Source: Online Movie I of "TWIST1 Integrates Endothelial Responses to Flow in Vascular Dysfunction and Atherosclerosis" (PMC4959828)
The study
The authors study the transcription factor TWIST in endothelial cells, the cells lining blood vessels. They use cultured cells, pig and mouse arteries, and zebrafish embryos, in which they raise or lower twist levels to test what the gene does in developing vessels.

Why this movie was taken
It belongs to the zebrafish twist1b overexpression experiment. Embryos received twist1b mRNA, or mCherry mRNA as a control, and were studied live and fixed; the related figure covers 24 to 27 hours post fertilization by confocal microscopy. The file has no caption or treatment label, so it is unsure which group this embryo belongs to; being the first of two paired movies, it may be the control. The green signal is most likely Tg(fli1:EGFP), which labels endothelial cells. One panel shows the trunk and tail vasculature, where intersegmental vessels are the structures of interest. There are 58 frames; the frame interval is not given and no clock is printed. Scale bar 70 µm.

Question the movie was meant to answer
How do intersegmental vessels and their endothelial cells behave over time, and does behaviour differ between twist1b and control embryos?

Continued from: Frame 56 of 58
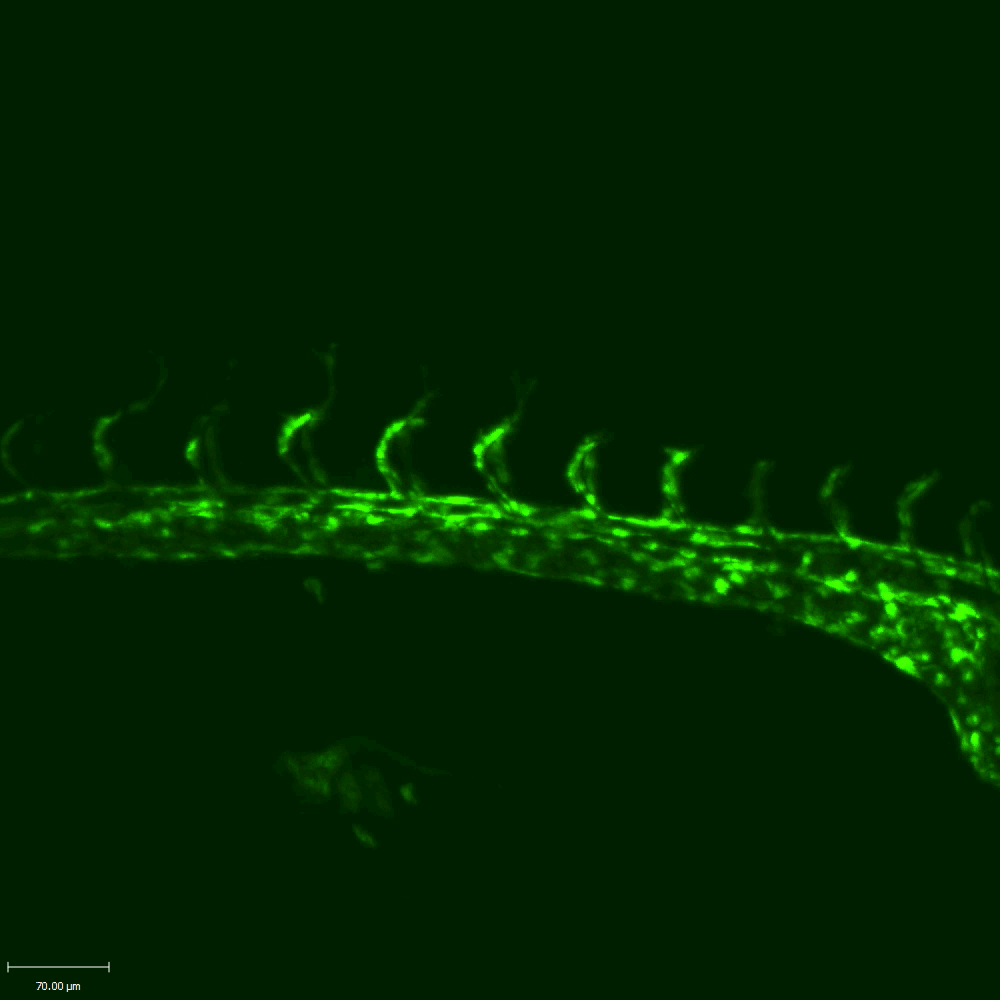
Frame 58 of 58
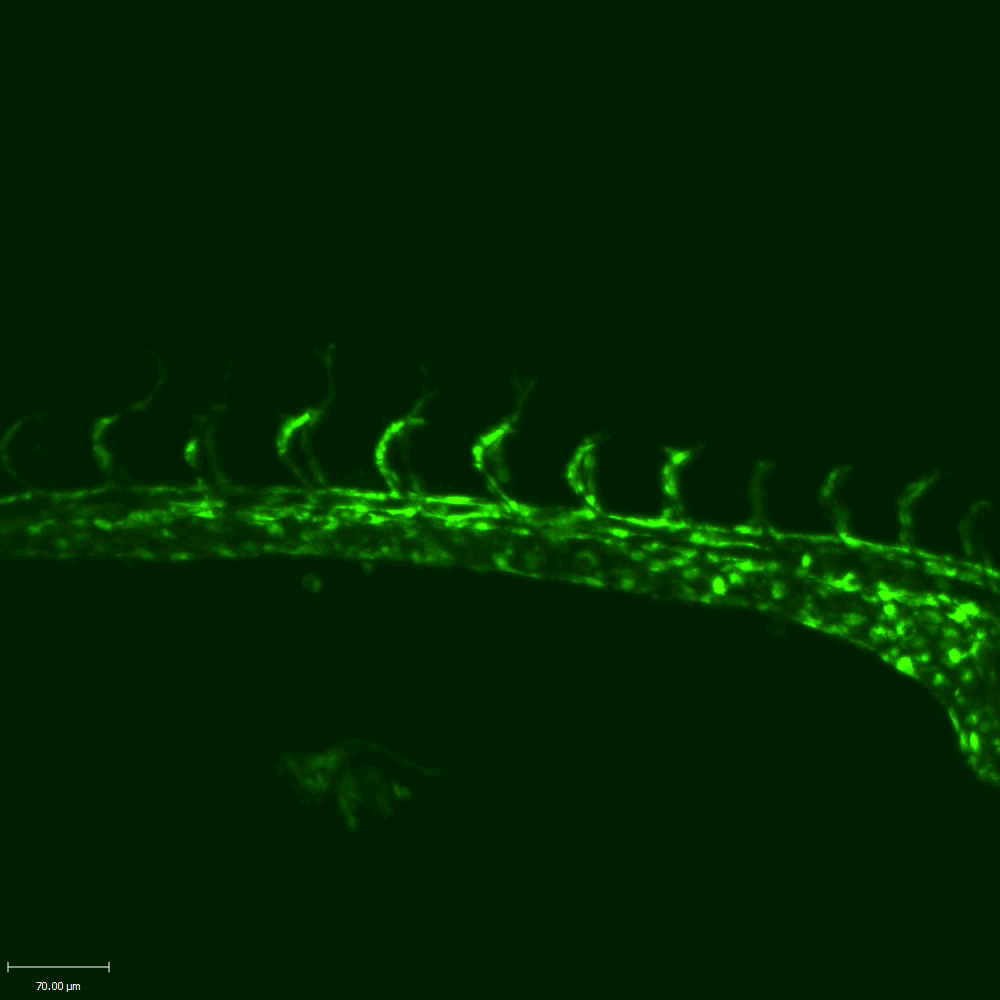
The intersegmental sprouts hold their position over this very short interval: the second, fourth, fifth and sixth keep their long dorsal processes, and the sixth keeps its fork. The fragment above the third sprout now trails a faint line toward that sprout, so it too is probably a distal filopodium. These extensions therefore outlast a single frame, but they have not yet pulled the sprout bodies dorsally. The movie ends before any neighbours join into a DLAV and without a resolvable tip-cell division; the third sprout's spot never divides. With no treatment label or frame interval, this slow advance cannot be credited to either mRNA.

The ventral cells remain the fastest movers. The lagging daughter withdraws its tail and rounds into a ring with a dim centre, perhaps a nucleus or vacuole. Given the two earlier outcomes, this could be a pause or preparation for mitosis. The more ventral cell crawls roughly 15 µm and reaches the dim patch over the yolk. In the caudal plexus, several rounded profiles now look ring-like, possibly blood precursors or small channels in cross-section, though a slight focus shift could also reveal them.

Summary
Endothelial cells leave the dorsal aorta as intersegmental sprouts, probably drawn by VEGF as in other zebrafish. Tip cells lead them toward a future dorsal vessel. No clock is given, so times are frame numbers; the related figure suggests roughly 24 to 27 hours post fertilization. The starting length of about 55 µm fits, since wild-type sprouts average 54 µm at 25 hours [PMC8412281].

At frame 1, regularly spaced sprouts already curve along presumed somite boundaries and shorten toward the tail. Through frame 17 the older ones barely advance, while the caudalmost rises. From about frame 25, rostral and mid-trunk tip cells extend fine processes dorsally, while the thicker sprout bodies remain near their original height. By frames 56 to 58, the second to sixth sprouts have faint leading ends roughly 88 to 100 µm above the aorta, nearly double their starting height; the fourth and sixth are branched. No neighbours join. Between about frames 20 and 40, the mid-trunk vein's interior darkens. Ventral to the trunk, motile cells roam, and one divides between frames 32 and 40.

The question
The movie answers this partly. It shows endothelial sprouts extending in two modes: little movement of the thick bodies, with thin leading processes that lengthen, branch and sometimes retract (compare frames 1, 32, 48 and 58). Extension differs between segments: strong in the second to sixth sprouts, only about 10 µm or less in the seventh to tenth. The youngest two instead lengthen as whole sprouts, by about 10 to 20 µm. No fusion or resolvable endothelial division occurs; without a nuclear marker, division could be missed.

The paired movie, equally long and unlabelled, shows a different embryo. Its sprouts start at similar lengths, but isolated labelled segments already lie dorsal to them, one sprout bridges to its caudal neighbour by about frame 19, and several tips link dorsally by the end. If treatment made this difference, it changed how sprouts extend and connect, but which embryo received twist1b is not shown. One embryo each also leaves stage, position and individual variation as explanations, so neither movie alone assigns the effect.

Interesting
First, tip cells turn dorsally and extend long processes while their thick bodies stay put (frames 32 to 58). A local guidance barrier may restrain them. I suggested the myoseptum, but many tips appear already past the sprout's bend, which weakens that if the bend marks the somite apex. The behaviour is clear, the cause uncertain. Test with a muscle-boundary marker, a nuclear reporter and semaphorin-plexin disruption.

Second, a migrating cell below the trunk rounds, divides and resumes crawling (frames 32 to 40), so early migratory cells can proliferate en route. I am confident of the division, because the daughters share the mother's signal. A myeloid identity is only probable, and a macrophage cannot be told from a neutrophil here. Test with mpeg1 and lyz reporters and a histone marker.

Third, dark space in the mid-trunk vein grows from under a tenth of its lower interior to about a third or more, starting near the tail end and spreading headward, while its wall and the sprouts stay bright. Lumen opening near the start of circulation, or blood precursors leaving, could explain it; focus could contribute. In the caudal plexus, by contrast, rounded cells remain numerous to the end. Test with separate endothelial and blood reporters, z-stacks and lumen dye.

